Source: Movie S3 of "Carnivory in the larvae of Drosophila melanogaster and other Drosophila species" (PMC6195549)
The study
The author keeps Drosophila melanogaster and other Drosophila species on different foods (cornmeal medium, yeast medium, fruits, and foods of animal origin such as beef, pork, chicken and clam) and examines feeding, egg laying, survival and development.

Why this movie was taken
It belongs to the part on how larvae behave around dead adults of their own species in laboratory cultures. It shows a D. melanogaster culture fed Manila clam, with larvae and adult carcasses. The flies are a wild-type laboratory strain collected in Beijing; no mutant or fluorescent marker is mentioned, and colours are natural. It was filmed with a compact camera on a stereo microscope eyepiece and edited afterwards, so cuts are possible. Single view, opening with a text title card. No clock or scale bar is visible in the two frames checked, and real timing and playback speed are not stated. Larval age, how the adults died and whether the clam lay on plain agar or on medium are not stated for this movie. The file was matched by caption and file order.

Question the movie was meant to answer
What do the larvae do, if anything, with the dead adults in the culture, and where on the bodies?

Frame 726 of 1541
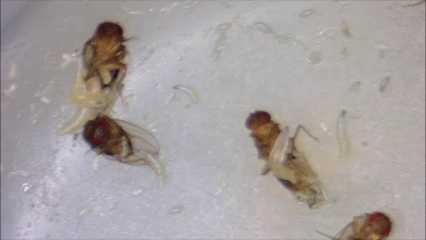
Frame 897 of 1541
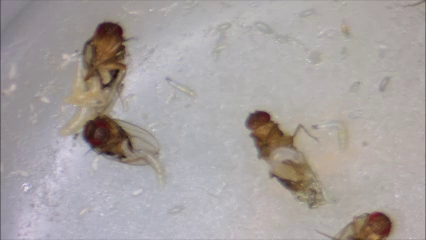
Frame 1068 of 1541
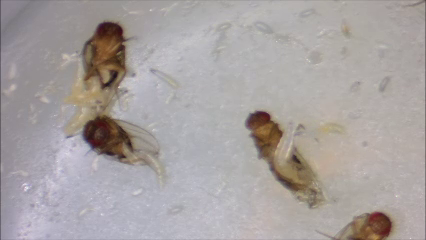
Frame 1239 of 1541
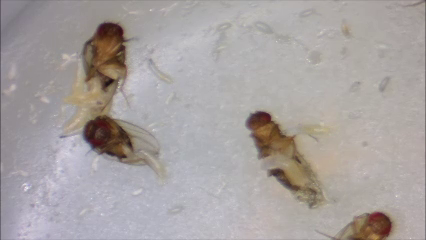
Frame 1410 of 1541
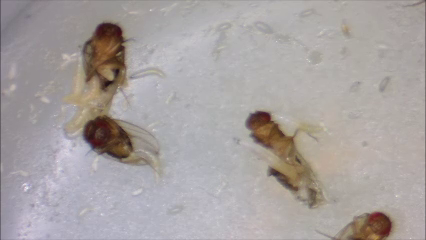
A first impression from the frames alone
Two larvae bring their heads to the same leg, and the resident then moves its search to the other side. Seen: the returning larva works along the raised leg (955-1068). The anchored crosswise larva stretches to the same place (994, again 1068-1072), so the two dark tips lie very close. By 1110 the resident has folded back, by 1188 it is hooked at the waist, and by 1227-1266 it works over the opposite flank while the newcomer stays by the leg base. Earlier notes describe both animals but do not link them. Inference: head-to-head contact may make an anchored larva give up a search sector, so larvae sharing a carcass would spread out. Two contacts and one switch could be coincidence.

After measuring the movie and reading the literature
Two maggots meet heads; lasting side-switch unexplained by contact
In one pair of fruit fly larvae eating a dead fly, the heads came together three times and the first larva swung away after two of them, but it returned after one and had also visited the other side before any meeting, so the film does not show that meeting made it give up its place.

Tests first. The claim that head contact makes an anchored larva give up a search sector needs replicate pairs, proof of touch and touch-impaired larvae. None can be had here: there is one pair, filmed from one side, and none of four other movies gives another. What could be run is a comparison with the same larva before contact, and its result is mixed.

A larva lies anchored across the opened abdomen of a dead adult and sweeps its head over what it can reach. A second larva returns along the raised leg. Their heads come close three times. At 997-1003 the tips overlap in projection, and the resident pulls off, crossing the carcass midline in about nine frames. But it is back beside the leg by 1045-1108. The second approach, about 5 px at 1099, ends in a fold at the leg base, where it stays beside the newcomer to about 1165. The reader's contact at 1068-1072 is not tip to tip. The third, about 3 px at 1174, was missed by the reader; the resident then swings left and is left in 19 of 19 sampled frames to the end. So the head crossed soon after 2 of 3 approaches, and left for good after 1 of 3.

Before any head contact the same larva had already worked that flank, in usable frames between 214 and 376 and again at 475-559, with brief midline visits later; 13 of 52 sampled positions from 487 to 954 are at or left of the midline. This meets the reader's weaker refutation, that a resident also switches flanks without contact; equal frequency is not shown. The trunk also began shifting about 1147, before the final crossing, and a third larva may be inside the abdomen.

Against my reading: none of 12 strongly right contact-free positions was followed by a crossing within 30 frames, and the final left stay is the longest in the film. The fast withdrawal may therefore well be a response to the other larva. That response is known: front-end touch gives withdrawal, head swings and a new direction (PMC3514245), and colliding larvae pause and then bend (PMC4980675). The source paper, in the text and figures opened, shows carcass eating but no such contact.

Seen: closeness, withdrawal, return, prior use of the flank. Untested: touch, cause, and any other larva. I give 0.75 to known withdrawal plus ordinary sweeping and 0.12 to lasting contact-driven yielding.

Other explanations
(1) Contact makes the resident yield the sector lastingly. For: 1 of 3 approaches is followed by a lasting move, and that stay is unusually long. Against: 2 of 3 are not; the same flank was used before contact; trunk shift came first. About 0.12.
(2) Trunk moved by a third larva or its own peristalsis. For: a dark tip read as another larva protrudes at 616-643; patch change at 1147-1171. Against: no push seen. About 0.3 as a contributing cause, compatible with the others.
(3) Food at the leg base used up. For: long work there. Against: the newcomer goes on working there. Cannot be tested.
(4) Projection artefact: heads overlap without touching. The digitising error allows gaps up to about 9-10 px at the closest frames; cannot be settled from one view.

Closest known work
Nearest: PMC3514245 (opened): gentle touch at head or thorax gives quick withdrawal, hesitation, head swings and reorientation. Same: the 1003-1012 withdrawal. Differs: single crawling larvae touched by an experimenter.
PMC4980675 (opened): more than 1,400 larva-larva collisions; a 1-2 s stop, then a short rise in bending. Same: contact between larvae then reorientation. Differs: freely crawling wandering-stage larvae, not feeding or anchored.
PMC4585850 (opened): larvae scavenge adult carcasses; no contact-driven spacing in passages read. PMC6257210 (opened): larvae choosing clean or infected carcasses; no pairwise contact in passages read.
PMC7392940, PMC11551076, PMC12003498 (abstracts only): coordinated feeding clusters.
Left as new: only the setting, a feeding larva anchored in a carcass, in one pair. Lasting yielding would be new but is not shown. Searches in checks showed nothing on it.

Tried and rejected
Splices as the cause: only regular keyframe jumps. 1068-1072 as tip contact: 11-15 px apart. Contact-free switching rate: run now; it partly goes against my reading (0 of 12 fast crossings from >=20 px). Effect of digitising error: run. Left stay to the end: checked on registered frames, 19 of 19 left. Template alignment fails about 241-277, not used. Second pair in four other movies: none usable. Cannot be run here: touch in depth, touch-impaired larvae, replicate pairs, a valid significance test.

